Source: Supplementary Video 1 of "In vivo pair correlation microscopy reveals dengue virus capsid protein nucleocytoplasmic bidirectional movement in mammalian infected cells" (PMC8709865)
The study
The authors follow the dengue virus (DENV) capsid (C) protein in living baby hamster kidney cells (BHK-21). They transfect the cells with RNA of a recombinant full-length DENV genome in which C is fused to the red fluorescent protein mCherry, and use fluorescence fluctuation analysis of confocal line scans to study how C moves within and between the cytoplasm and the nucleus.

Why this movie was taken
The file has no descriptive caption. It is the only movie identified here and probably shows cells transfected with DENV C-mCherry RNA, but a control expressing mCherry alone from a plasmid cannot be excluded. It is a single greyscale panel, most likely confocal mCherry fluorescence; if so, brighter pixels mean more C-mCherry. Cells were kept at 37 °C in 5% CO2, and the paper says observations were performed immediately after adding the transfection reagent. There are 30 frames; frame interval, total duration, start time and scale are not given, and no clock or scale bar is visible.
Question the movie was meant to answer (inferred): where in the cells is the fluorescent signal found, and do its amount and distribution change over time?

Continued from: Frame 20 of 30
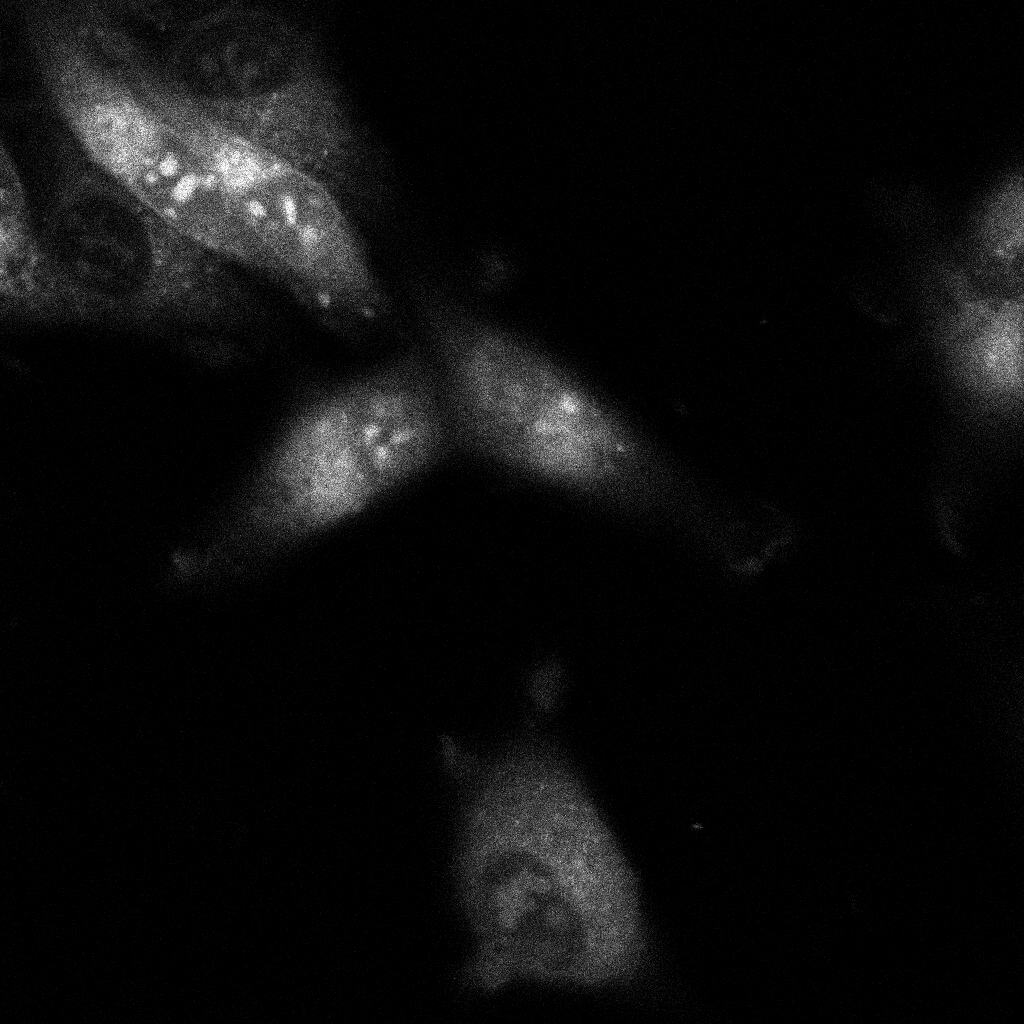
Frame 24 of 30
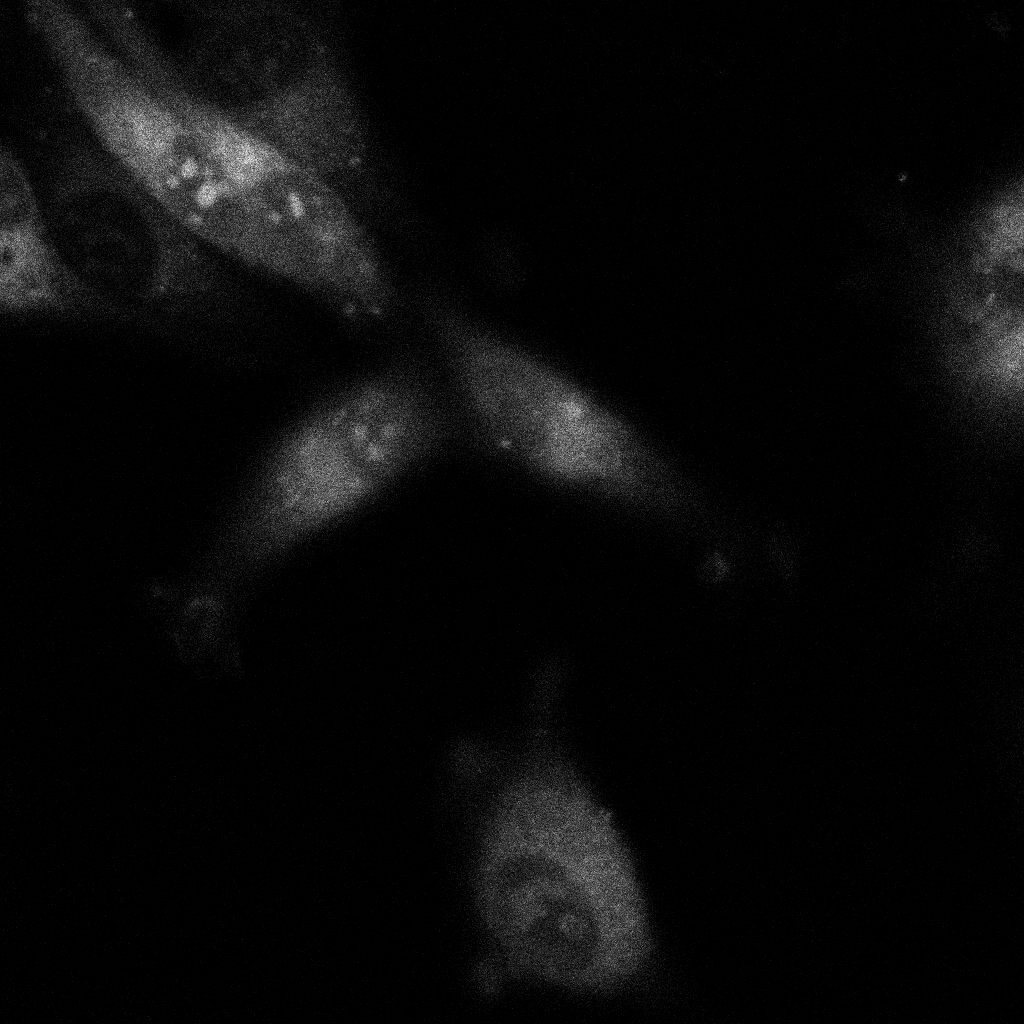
C-mCherry remains nucleolar through frame 23 in the upper pair and left central cell, and the right central cell's cytoplasmic mass keeps brightening. In the lowest and topmost cells the cytoplasm still gains on the nucleoli. At frame 24 every cell dims together by roughly 20-40%. Nucleoli and nuclear edges stay as crisp as before relative to brightness, so weaker illumination or detection is likelier than defocus, and far likelier than synchronous degradation or nuclear export.

In one nucleus of the upper pair, the elongated nucleolus changes shape: its side arm narrows to a nearly separate body at frame 20, broadens again by frames 22-23 and is indistinct at 24. The arm was already part of this nucleolus in frames 14-18, so this is a branched nucleolus flexing or tilting rather than good evidence that two nucleoli fused. In the other nucleus, flanking nucleolar bodies fade from about frame 22 while the central rod persists; they may be leaving the focal plane or losing C.

The left central cell's outer tip advances: its small ruffle gives way by frame 23 to a frilled, fan-shaped edge farther out, still visible at frame 24. Actin polymerisation probably drives this, so the cell remains motile while carrying C.

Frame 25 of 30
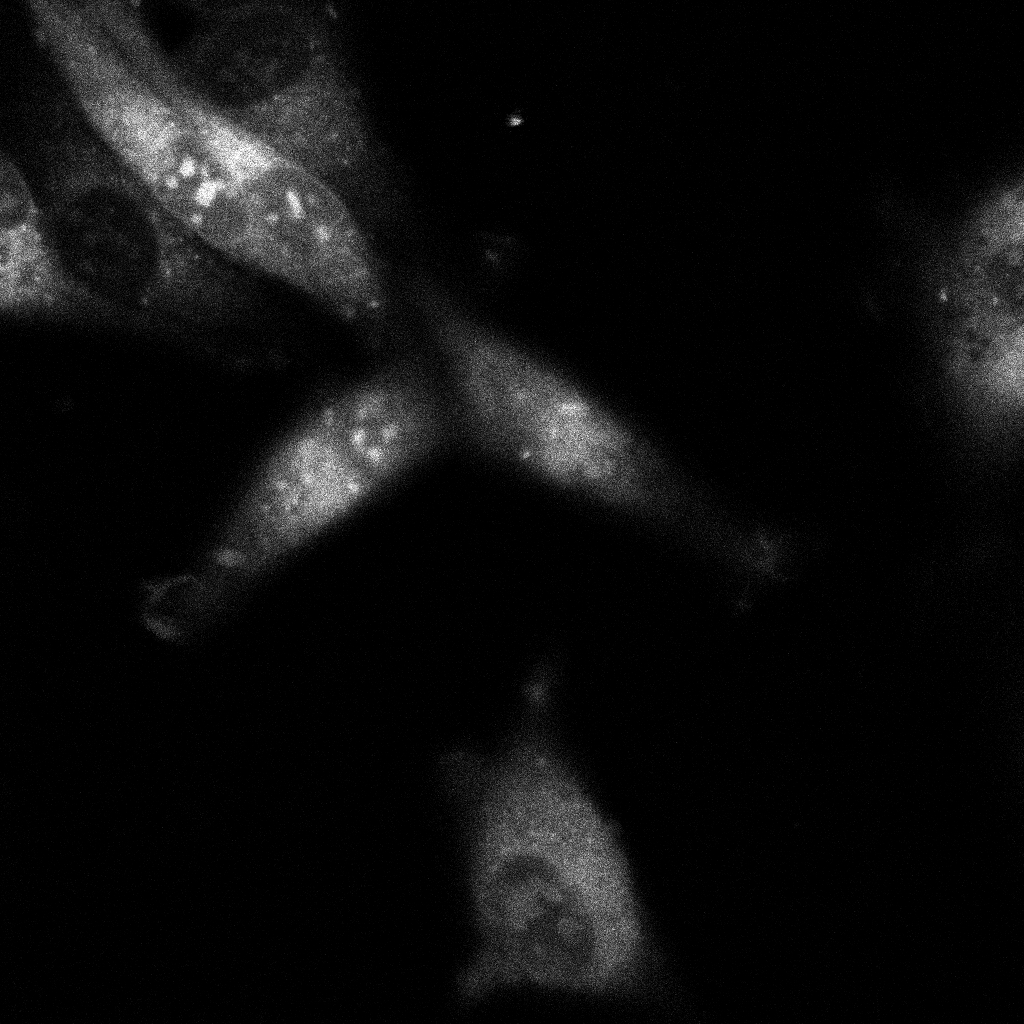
C-mCherry regains its earlier brightness in nucleoli and cytoplasm of every cell at once, so frame 24's dimming was a passing loss of illumination or detection, not degradation or export. Nucleoli and nuclear edges had stayed equally crisp during the dip, which argues against focus as the main cause.

In the upper pair, the third nucleolar body that had faded is distinct again, so it had not dissolved. The other nucleus's nucleolus again shows its side arm, as before the dip. A dark cleft now runs between two parallel processes that reach away from the central cells, one leading from each dense cytoplasmic mass. Although no seam crosses between the nuclei, this makes two elongated, overlapping cells more plausible than one binucleate cell.

The left central cell's cytoplasmic puncta and small dark spots also return, probably vesicles or lipid droplets that the dim frame had obscured.

The cell edges keep remodelling: the left central cell's fan gives way to a curled ruffle, while the right central cell's tip reaches farther out and splays, probably through actin-driven protrusion.

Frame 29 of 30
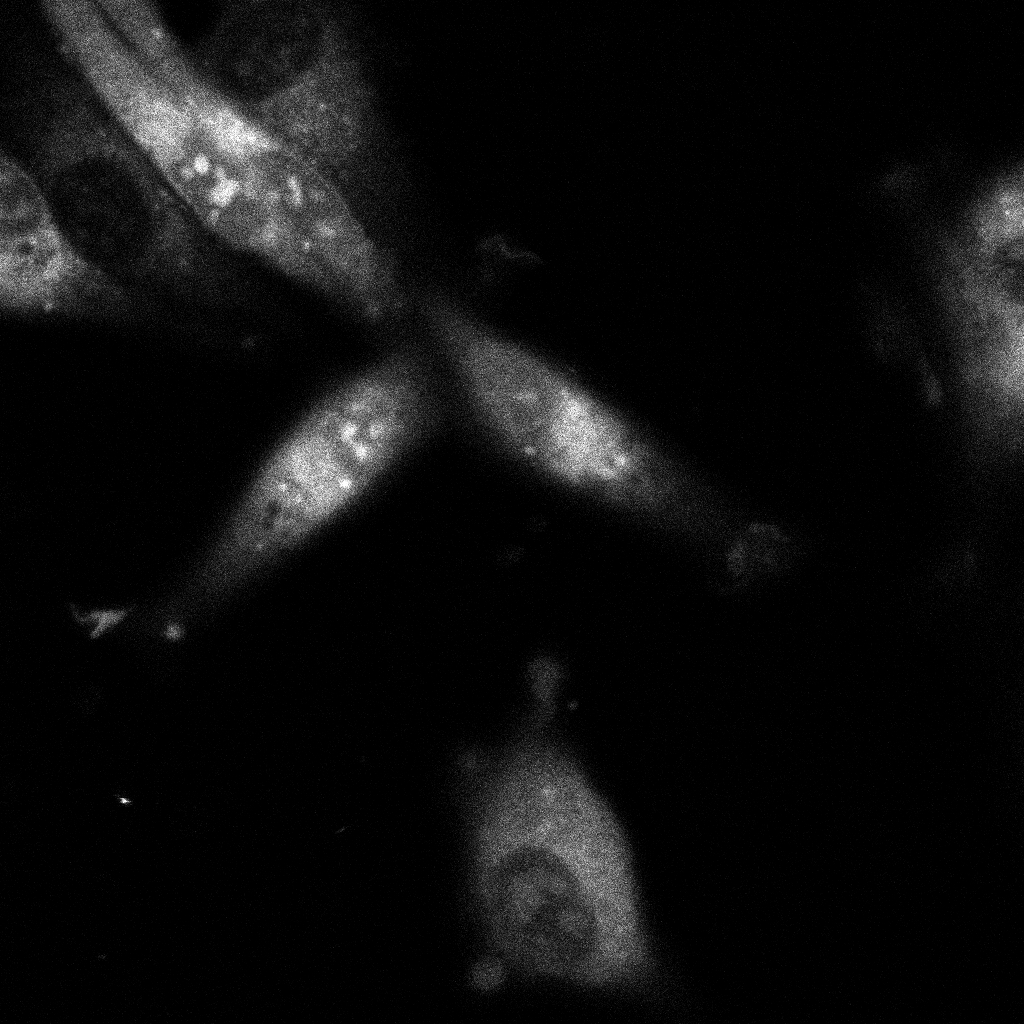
The cells now diverge in where C-mCherry accumulates. Both central cells keep brightening, by roughly 15% in the left and more than a quarter in the right, while the upper pair changes little overall. In one upper nucleus the nucleoli hold steady; in the other they lose about a sixth of their signal beside undiminished cytoplasm. The topmost cell's nucleoli also fall further below its cytoplasm, and the dark-nucleus neighbour's faint nucleolar streaks fade. C may be leaving these nucleoli or being replaced less quickly, though a slow axial shift could contribute.

The persistent, branched upper nucleolus gains a link to a small body beside it by frames 28-29. In the left central cell, two nucleoli draw close and appear partly bridged from frame 26; this could be early fusion or a slight tilt of the nucleus. The right central cell's dim oval is now clearer and lies beside its brightest mass, so that mass is probably perinuclear cytoplasm. In the left central cell, a dark cytoplasmic space enlarges from frame 28, perhaps a vacuole excluding C.

Both central cells lengthen into spindles, their tips rebuilt from frame to frame. The left one's bright, angular piece looks detached in frame 29, but is probably a raised ruffle joined by membrane too thin to register.

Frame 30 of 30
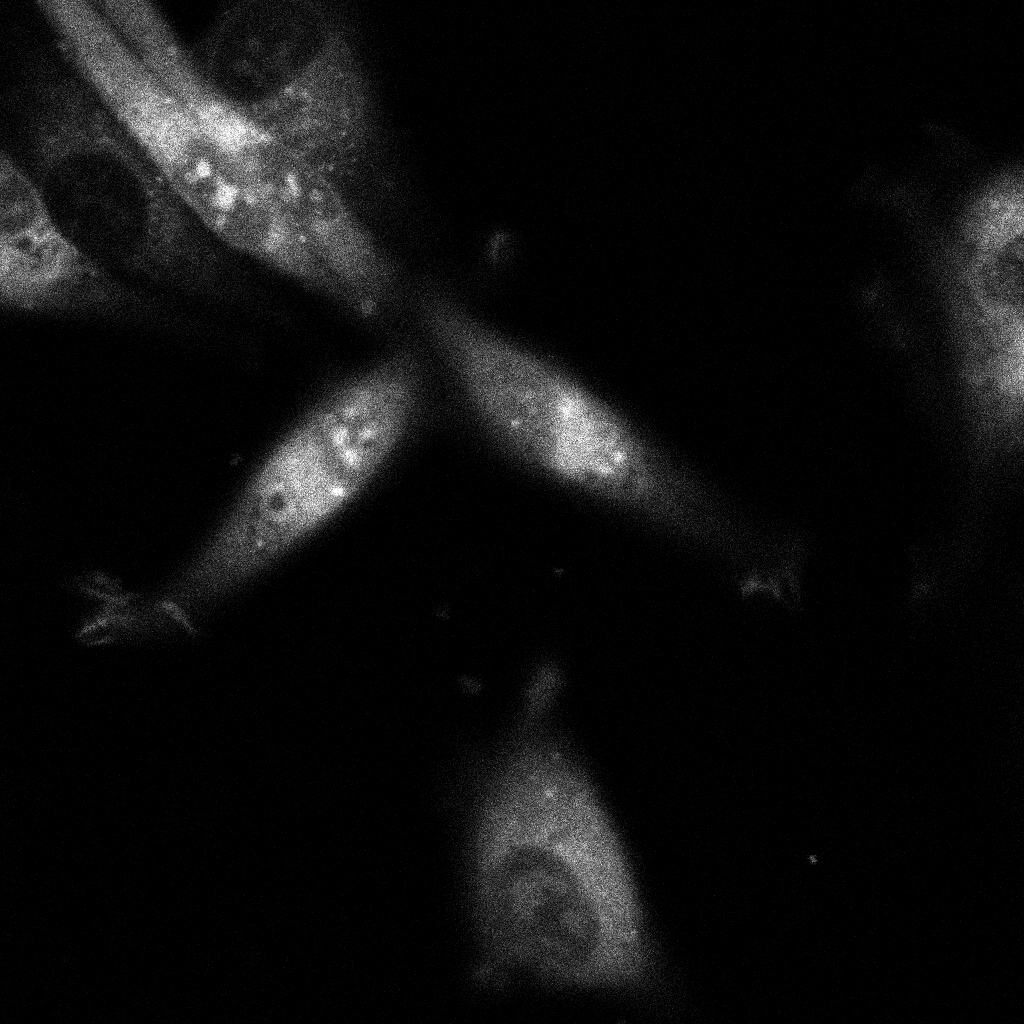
C-mCherry ends the movie in two patterns. The left central cell and one nucleus of the upper pair keep bright nucleoli, whereas the lowest and topmost cells hold much more in the cytoplasm than in their nuclei; this step adds no new shift. The dark-nucleus neighbour has only a trace of nucleolar signal despite its clear nuclear outline, so cells differ in how much C they make, admit to the nucleus or retain there.

The upper pair's branched nucleolus persists. The bridge between the left central cell's two nucleoli is at its strongest, which slightly favours contact or early fusion over a one-frame tilt.

The left central cell's cytoplasmic space is now round and sharply bounded, as expected of a vacuole or large lipid droplet that excludes C from its core. Fine puncta and holes also sharpen in neighbouring cells, so focus probably contributes.

The left cell's seemingly detached piece is now part of a faint, ribbed fan continuous with the cell, supporting a raised ruffle. The right cell's tip becomes a compact, bright-edged ruffle. Both cells are now narrow spindles, about 2.7 times as long as wide, so actin-driven remodelling probably continues.

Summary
These BHK-21 cells most likely translate transfected dengue RNA into C-mCherry in the cytoplasm; some of the protein enters nuclei and is held in nucleoli, probably by binding of basic C to RNA. No clock is given, so times are frame numbers.

In frames 1–4 fluorophore is sparse, yet the lowest cell already shows a nucleolar patch. When noise drops at frame 5, nucleoli become visible in several cells. C-mCherry then builds up throughout the movie, though unevenly. The upper pair rises steeply to about frame 14 and slowly levels off by about frame 20; both central cells and the lowest cell keep gaining to the end. From about frame 14 the cells diverge: some nucleoli stay bright, while in others cytoplasmic C pulls ahead of nuclear C. The dimming at frame 24 reverses by frame 25 without loss of sharpness, so it was probably illumination or detection. The central cells meanwhile lengthen from rounded bodies into spindles with ruffling, probably actin-driven tips, and stay attached.

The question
The movie answers this partly. C-mCherry lies in the cytoplasm and is enriched over nucleoplasm in the nucleoli of many cells (frames 8, 18 and 30). mCherry alone does not accumulate in one place in these cells, whereas C-mCherry collects in nucleoli with little in the nucleoplasm (PMC7260208), so this favours the fusion. The amount rises: the lowest cell's signal about doubles from frame 5 to 30, and the right central cell's brightest region nearly triples. The distribution also changes. The lowest cell's nucleolus is about 1.7 times as bright as its cytoplasm at frame 8, equal at frame 18 and 0.7 times at frame 30; the topmost cell shifts the same way. The left central cell and one upper nucleus keep nucleoli as bright as or brighter than the cytoplasm. Onset is unclear, because signal is present from frame 1 and image quality changes between frames 3 and 5. Bulk brightness cannot show the direction or rate of transport across the nuclear envelope.

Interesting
1. In the lowest cell, average nuclear signal is flat from about frame 11 to 30 while the cytoplasm nearly doubles, and the nucleolar peak falls by about a quarter from its maximum. New C may be retained in the cytoplasm, on RNA, membranes or lipid droplets, while the nucleolus releases some. Hepatitis B core protein fills and then empties nucleoli over time (PMC8545122), but that is a different virus. Moderate confidence in the shift, low in the cause, because an axial drift could dim a nucleolus. Test with z-stacks, a nucleolar marker and photobleaching.

2. The same trend appears in other cells: the topmost nucleoli and those of one upper nucleus dim, and the dark-nucleus neighbour's faint nucleolar streaks brighten to about frame 17 and then fade, while cytoplasm in each does not fall in step. Entry or retention may depend on C's assembly state or expression level. Moderate confidence in the pattern, low in the cause. Test by photoactivating cytoplasmic C, inhibiting transport and comparing localisation-signal mutants.

3. Two nucleoli in the left central cell draw together and become bridged (frames 26–30). The upper pair's branched nucleolus repeatedly loosens and rejoins its arm, so it is weaker evidence for fusion. C may alter nucleolar fluidity, or this may be ordinary coalescence. Low confidence. Test with fast 3D imaging of a nucleolar marker, with and without C.

